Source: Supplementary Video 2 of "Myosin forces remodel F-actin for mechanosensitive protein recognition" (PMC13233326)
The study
The authors ask whether force from myosin motors affects the structure of actin filaments and how a force-sensitive adhesion protein binds them. They use purified proteins on electron microscopy grids, as well as cells and simulations.

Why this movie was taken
It checks the purified system on the grids later used for cryo-EM. There are no cells. GFP-tagged motors are fixed to a holey carbon film by an anti-GFP antibody; actin filaments (chicken muscle actin, 10% rhodamine-labelled) are added without any other anchor, in buffer with ATP. Left panel: myosin-6 (human, pointed-end-directed). Right panel: myosin-5 (mouse, barbed-end-directed). Blue is rhodamine-actin epifluorescence; grey is a bright-field image of the carbon film, with the regular pale discs being its holes (nominally 1.2 µm wide). Bright-field was taken as single images before and after the sequence, not at every time point. Room temperature, one exposure every 2-3 s; the clock, printed in the left panel only, runs 0 to 80 s. The scale bar length is not given.

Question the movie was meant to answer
How do unanchored actin filaments behave over time on the grid surface with each motor alone?

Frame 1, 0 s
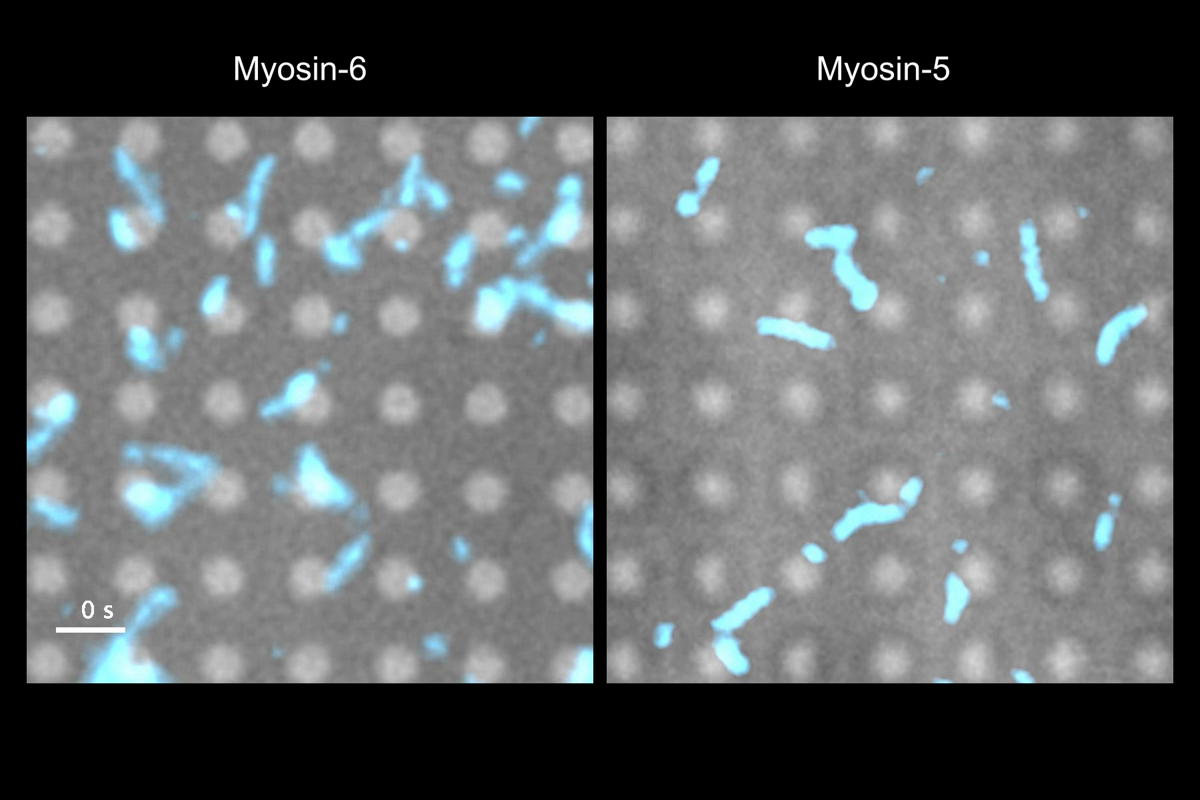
Two reconstituted motor-filament systems are about to show whether each myosin alone can move free actin across a cryo-EM grid. Antibody-held, GFP-tagged motors should sit mainly on the carbon and not across its open holes. Each motor head binds actin, swings its lever arm and needs fresh ATP to let go. Because the motors are fixed, their strokes should push the filament instead: myosin-6, stepping toward the pointed end, should drive it barbed end first, and myosin-5 should drive it pointed end first. With no other anchor, only motors, drag and chance sticking resist gliding, so any sustained tension would have to come from motors working against one another or against a snag.

At this moment actin has already landed on both surfaces. On myosin-5 about half the pieces are compact and shorter than a hole, and the longest filaments reach about two hole diameters; they are sparse and mostly separate, some gently bent. The myosin-6 field holds more actin, including longer branching or overlapping strands and broad patches that are probably several filaments together. Many pieces reach over or beside holes, where part of a filament may hang without motors; actin there looks paler only because it is overlaid on the bright hole. The rhodamine label does not reveal polarity, and one frame cannot separate gliding filaments from stuck ones.

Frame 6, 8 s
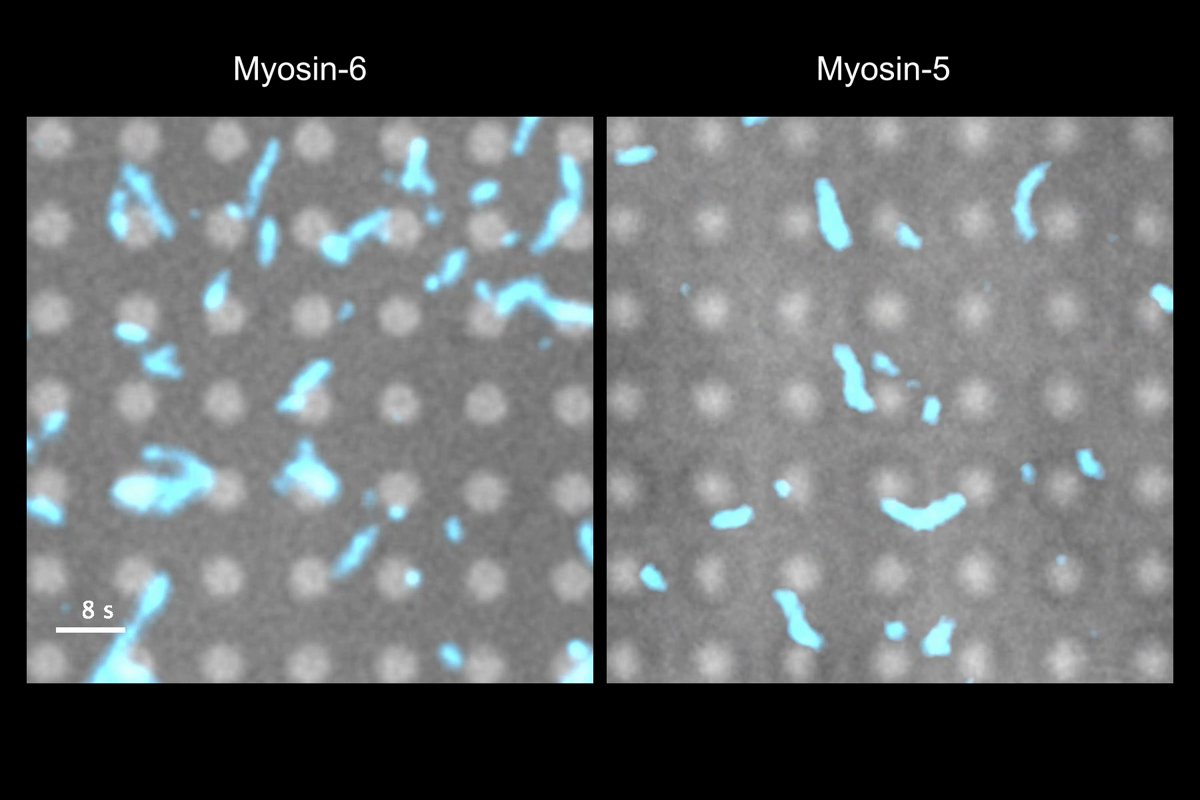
Myosin-5 is now clearly propelling unanchored actin. Single filaments slide lengthwise, and neighbours head in different directions, which rules out flow and argues against diffusion. Using the hole array as a ruler, several cover roughly 1.5-2.3 µm in 8 s, or about 0.2-0.3 µm/s. As a filament advances it changes curvature: one arches one way, then bows the other, probably because successive motors steer its leading tip while the rest follows. Not every filament keeps its hold. A short one lying over a hole is gone by 6 s, and a similar piece turns up nearly 5 µm away, then another about 2 µm further on by 8 s, sharp and gliding. Gliding cannot cover that, so one filament probably let go and was recaptured, although new arrivals from solution are possible.

Myosin-6 moves actin too, but at only about 0.06 µm/s. One clump resolves into two pieces, supporting the idea that broad patches are several filaments. Myosin-6's slower cycle probably explains part of this difference: on DNA scaffolds, paired myosin-6 motors walked about half as fast as paired myosin-5 (PMC4377546). Crowding or opposing motors may add the rest. Filaments that advance this freely are unlikely to be under large, sustained tension.

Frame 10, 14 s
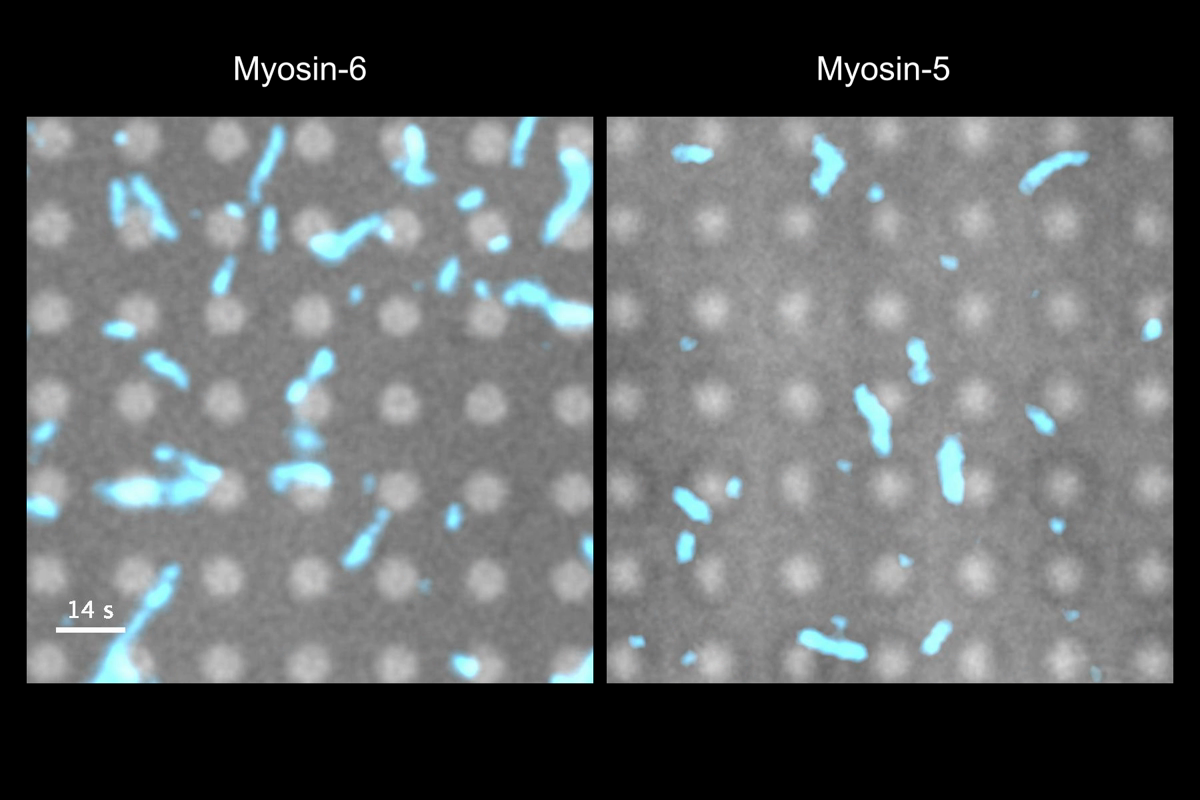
Myosin-5 motors keep most filaments gliding and now turn one sharply. The long bowed filament sweeps its leading tip round, pulls its tail after it and ends almost perpendicular to its starting line, at about 0.3 µm/s by the hole ruler. Actin is stiff over this ~2 µm length, so motors catching the tip off-axis probably impose the bend, and an unanchored tail simply follows.

Two short pieces glide toward each other, coincide as one compact spot at 12 s and are drawing apart at 14 s. They arrived separately and from opposite sides, so this is two filaments crossing, probably with opposite polarity, and not one breaking. Another short filament stops: it lies in place from 8 to 14 s while neighbours pass, so a motor, or a sticky spot, can hold actin here too. A third, beside a hole, shifts more than 1 µm between 10 and 12 s, over twice the gliding distance, probably by release and recapture.

Myosin-6 still moves actin at about 0.06 µm/s: one long strand advances its tip, a clump sheds a piece and a V-shaped pair opens into two filaments. Its crowded patches are therefore at least partly sliding bundles or overlaps, not permanently jammed aggregates.

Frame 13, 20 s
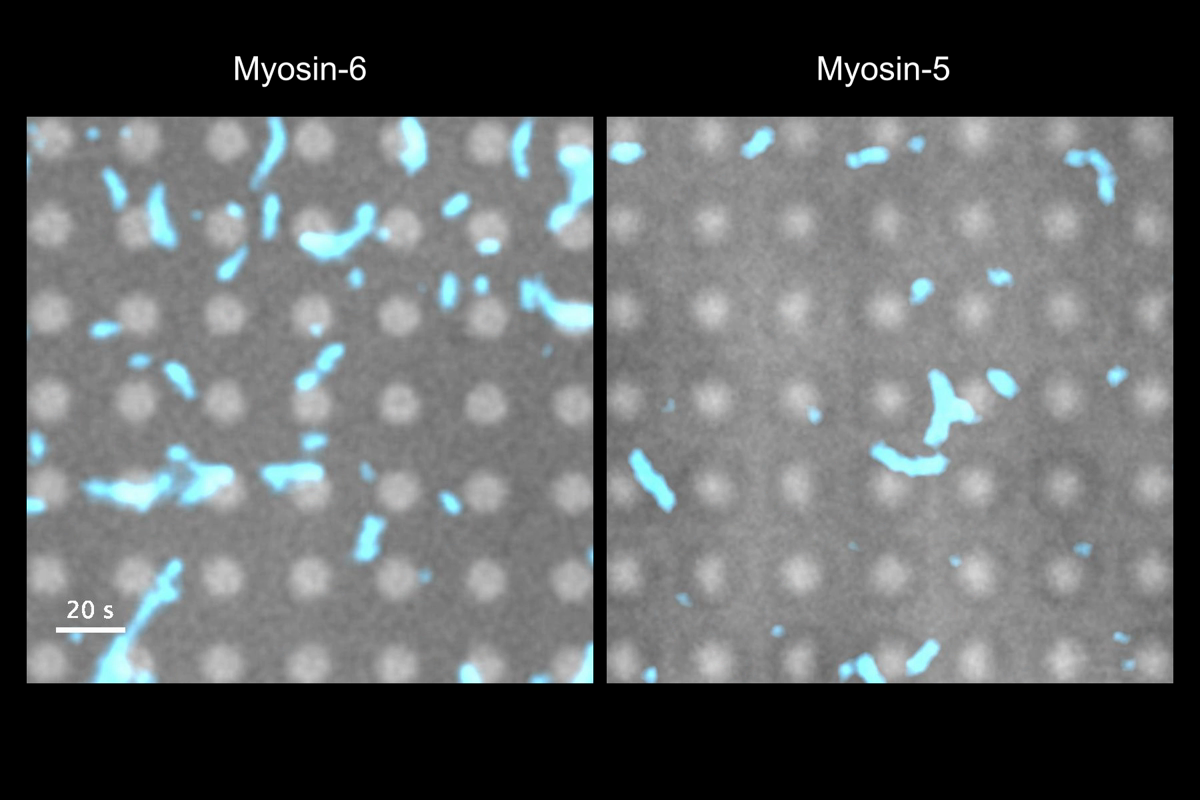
Myosin-5 keeps steering and transporting actin through encounters between filaments. Two long filaments slide past each other in opposite directions at up to about 0.3 µm/s by the hole ruler: one bends as its leading tip swings sideways and briefly touches the other's trailing end, then a gap reopens. The two short pieces that crossed continue apart; one runs into the ascending long filament and emerges from its far side. This "branch" is most likely a crossing, since no branching protein was added. Two other short filaments, one following the other, come into line by 18 s and glide on as one 2.1 µm line, so their polarity probably matches; overlap and end-to-end contact look alike. Another filament hooks its tip through almost a right angle, as expected if motors redirect a free leading end. The stalled filament stays put until 18 s, then restarts at normal gliding speed, so its hold was temporary.

Myosin-6 still drives slower motion. One strand advances about half a micrometre while a short piece separates behind it, probably an overlapping filament of opposite polarity. The large horizontal patch lengthens at both ends by about 0.3 µm each, as overlapping filaments driven apart would do, so at least part of that patch is gliding at the usual myosin-6 speed.

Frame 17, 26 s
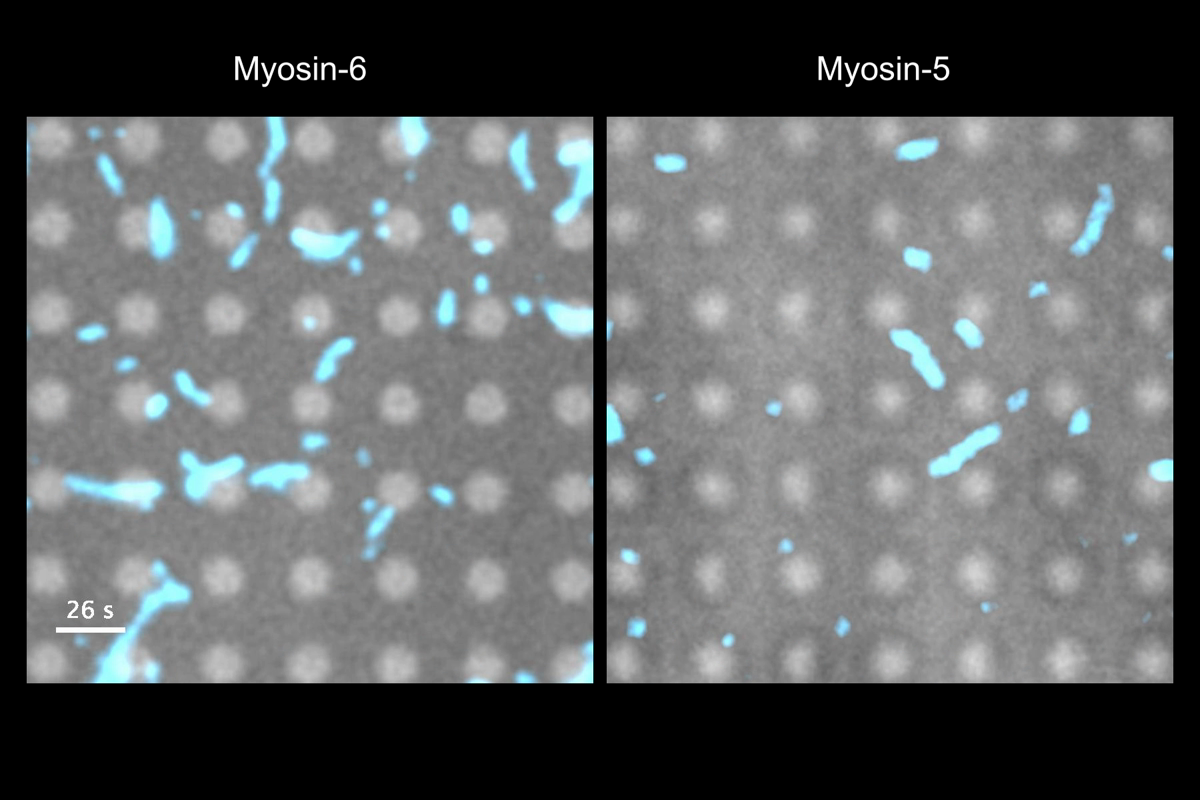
Myosin-5 pulls the apparent branch apart, confirming it was a crossing. The long filament continues up its own path while the short one slides off to its far side, leaving both intact. The hooked filament completes its turn: its tail threads round the bend its tip laid down, as expected when motors along its length guide it. The filament below arches, then straightens on a new heading. Long filaments and several short pieces alike cover about 1.6-1.7 µm in 6 s (0.27-0.3 µm/s), so speed is probably set more by the motor cycle than by filament length or drag.

Myosin-6 now splits its large horizontal patch, and by 22 s a gap has opened as one strand slides away at about 0.07 µm/s; slow shearing of overlapping filaments fits well. The end of the lower-left strand forks: a short piece stays at the rim of a hole while a longer strand turns aside from it, so this end too was more than one filament. A short piece also appears at another hole edge between 22 and 24 s, probably actin landing from solution.

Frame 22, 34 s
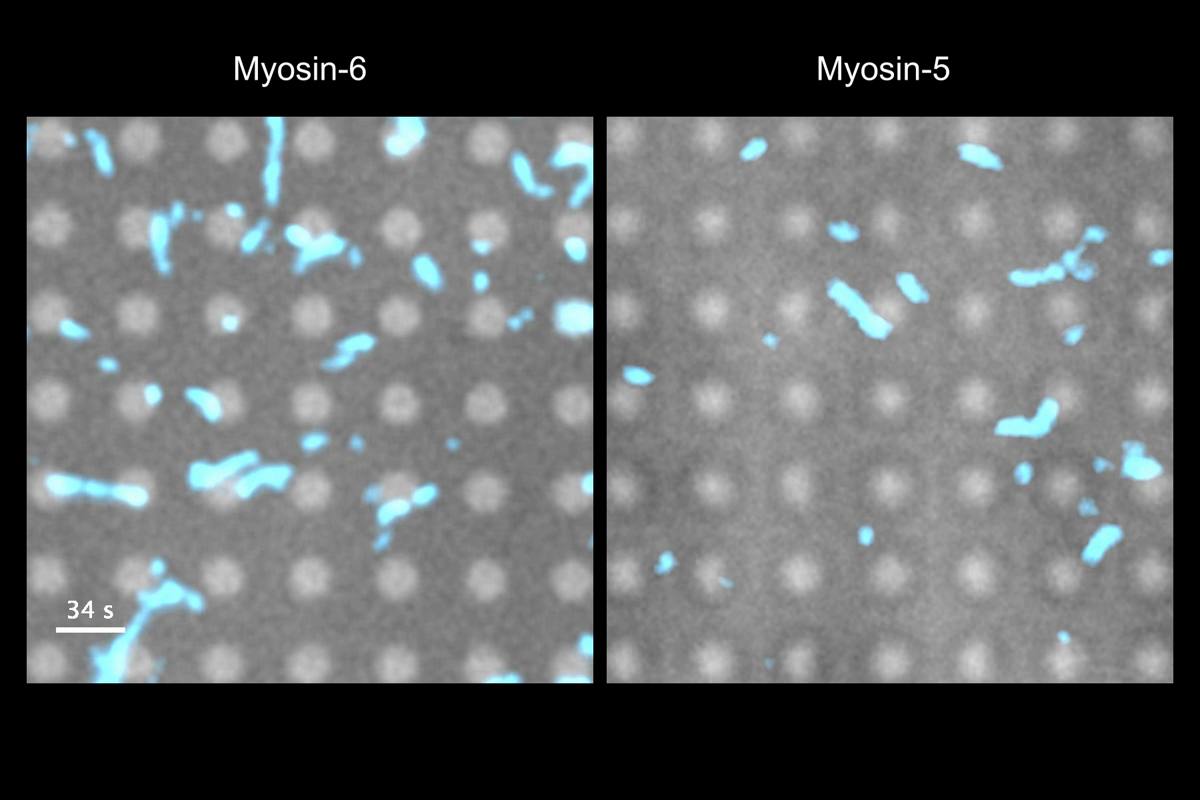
Myosin-5 keeps driving actin at about 0.25-0.3 µm/s, with the long filaments showing no slowing. A long filament swings its tip aside and then back, bowing one way and then the other before straightening, so these bends are transient. Another long filament bends its tip sharply upward at a hole edge while its tail keeps advancing. The tip may have swung over the motor-free gap and been caught by new motors, or it may have been held briefly while motors behind pushed it into a bend. Near the upper right, a long filament meets an oncoming short piece, forming a temporary Y, and continues past it while its leading end turns.

Myosin-6 remains several times slower: the left horizontal strand moves about 0.5 µm in 8 s. Next to it, two strands close their gap and slide alongside each other, as expected for filaments of opposite polarity. A spindle-shaped patch also opens and sheds a piece, again suggesting overlap. In the lower-left assembly the short piece at the hole rim detaches from the fork and stops, while the longer strand's free end advances about 0.45 µm and begins to curve. Motors therefore drive that strand at the usual speed, and the piece left behind is held separately.

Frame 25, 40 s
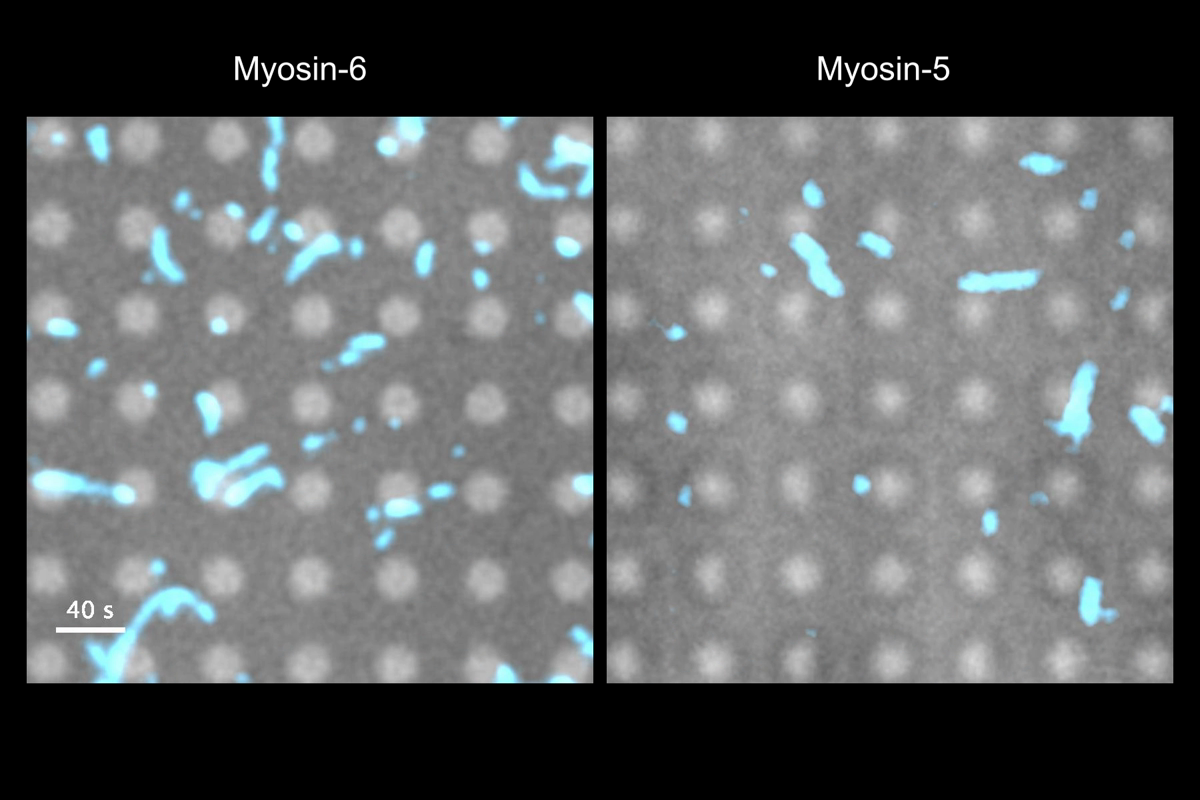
Myosin-5 keeps transporting actin at about 0.27-0.3 µm/s, and the filament bent at a hole edge now shows how a hook resolves. Its tail advances while the bend first tightens, then its tip swings sideways across the hole and the filament straightens. This favours a tip held briefly by edge motors, then released so that stored bending energy springs the stiff filament straight. It then turns and glides on, so the load was probably transient. A short piece moving the other way reaches its tail, making the base look forked. The earlier Y separates into a long filament and short pieces, confirming another crossing.

Myosin-6 continues at about 0.06-0.07 µm/s. The lower-left strand's free end advances another 0.45 µm and curves into a smooth arch, its body following the path of its tip, as expected when motors along its length guide it. The short piece above the arch has not moved, so a moving strand and a held one sit less than a micrometre apart. Other clumps shed pieces, and the paired strands shift slightly in opposite directions, supporting opposite polarity.

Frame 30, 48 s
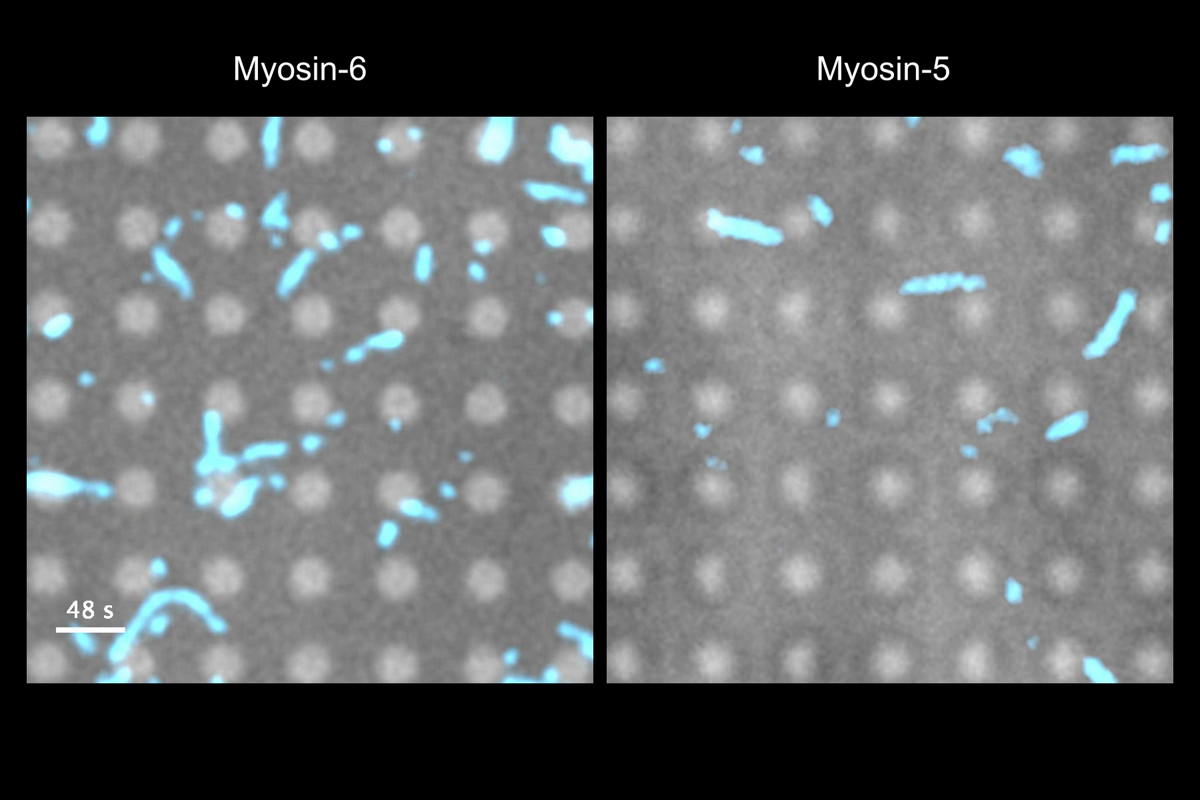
Myosin-5 motors keep propelling actin through encounters, at about 0.2-0.3 µm/s. The forked base seen at 40 s resolves as the short piece slips out sideways, so it was a crossing. The long filament above it bends, straightens and glides on. A second short filament turns through roughly a right angle and passes just behind its tail. Another long filament swings its heading toward horizontal while its tail follows, again without stalling.

Myosin-6 motors are teasing their assemblies apart: the lower-left arch slides along its own curve at about 0.06 µm/s and leaves a short piece beneath it, while the central clump opens into several strands. Near the top, a bright patch blurs and vanishes, and one appears about 2 µm away within 2 s. That is far too fast for gliding, so a bundle probably let go and was recaptured, although a new arrival from solution is possible. Nearby, a hooked strand straightens step by step: its upturned arm shortens from 40 s and is gone by 48 s as the strand slides forward, so the arm has probably just followed the rest round the bend.

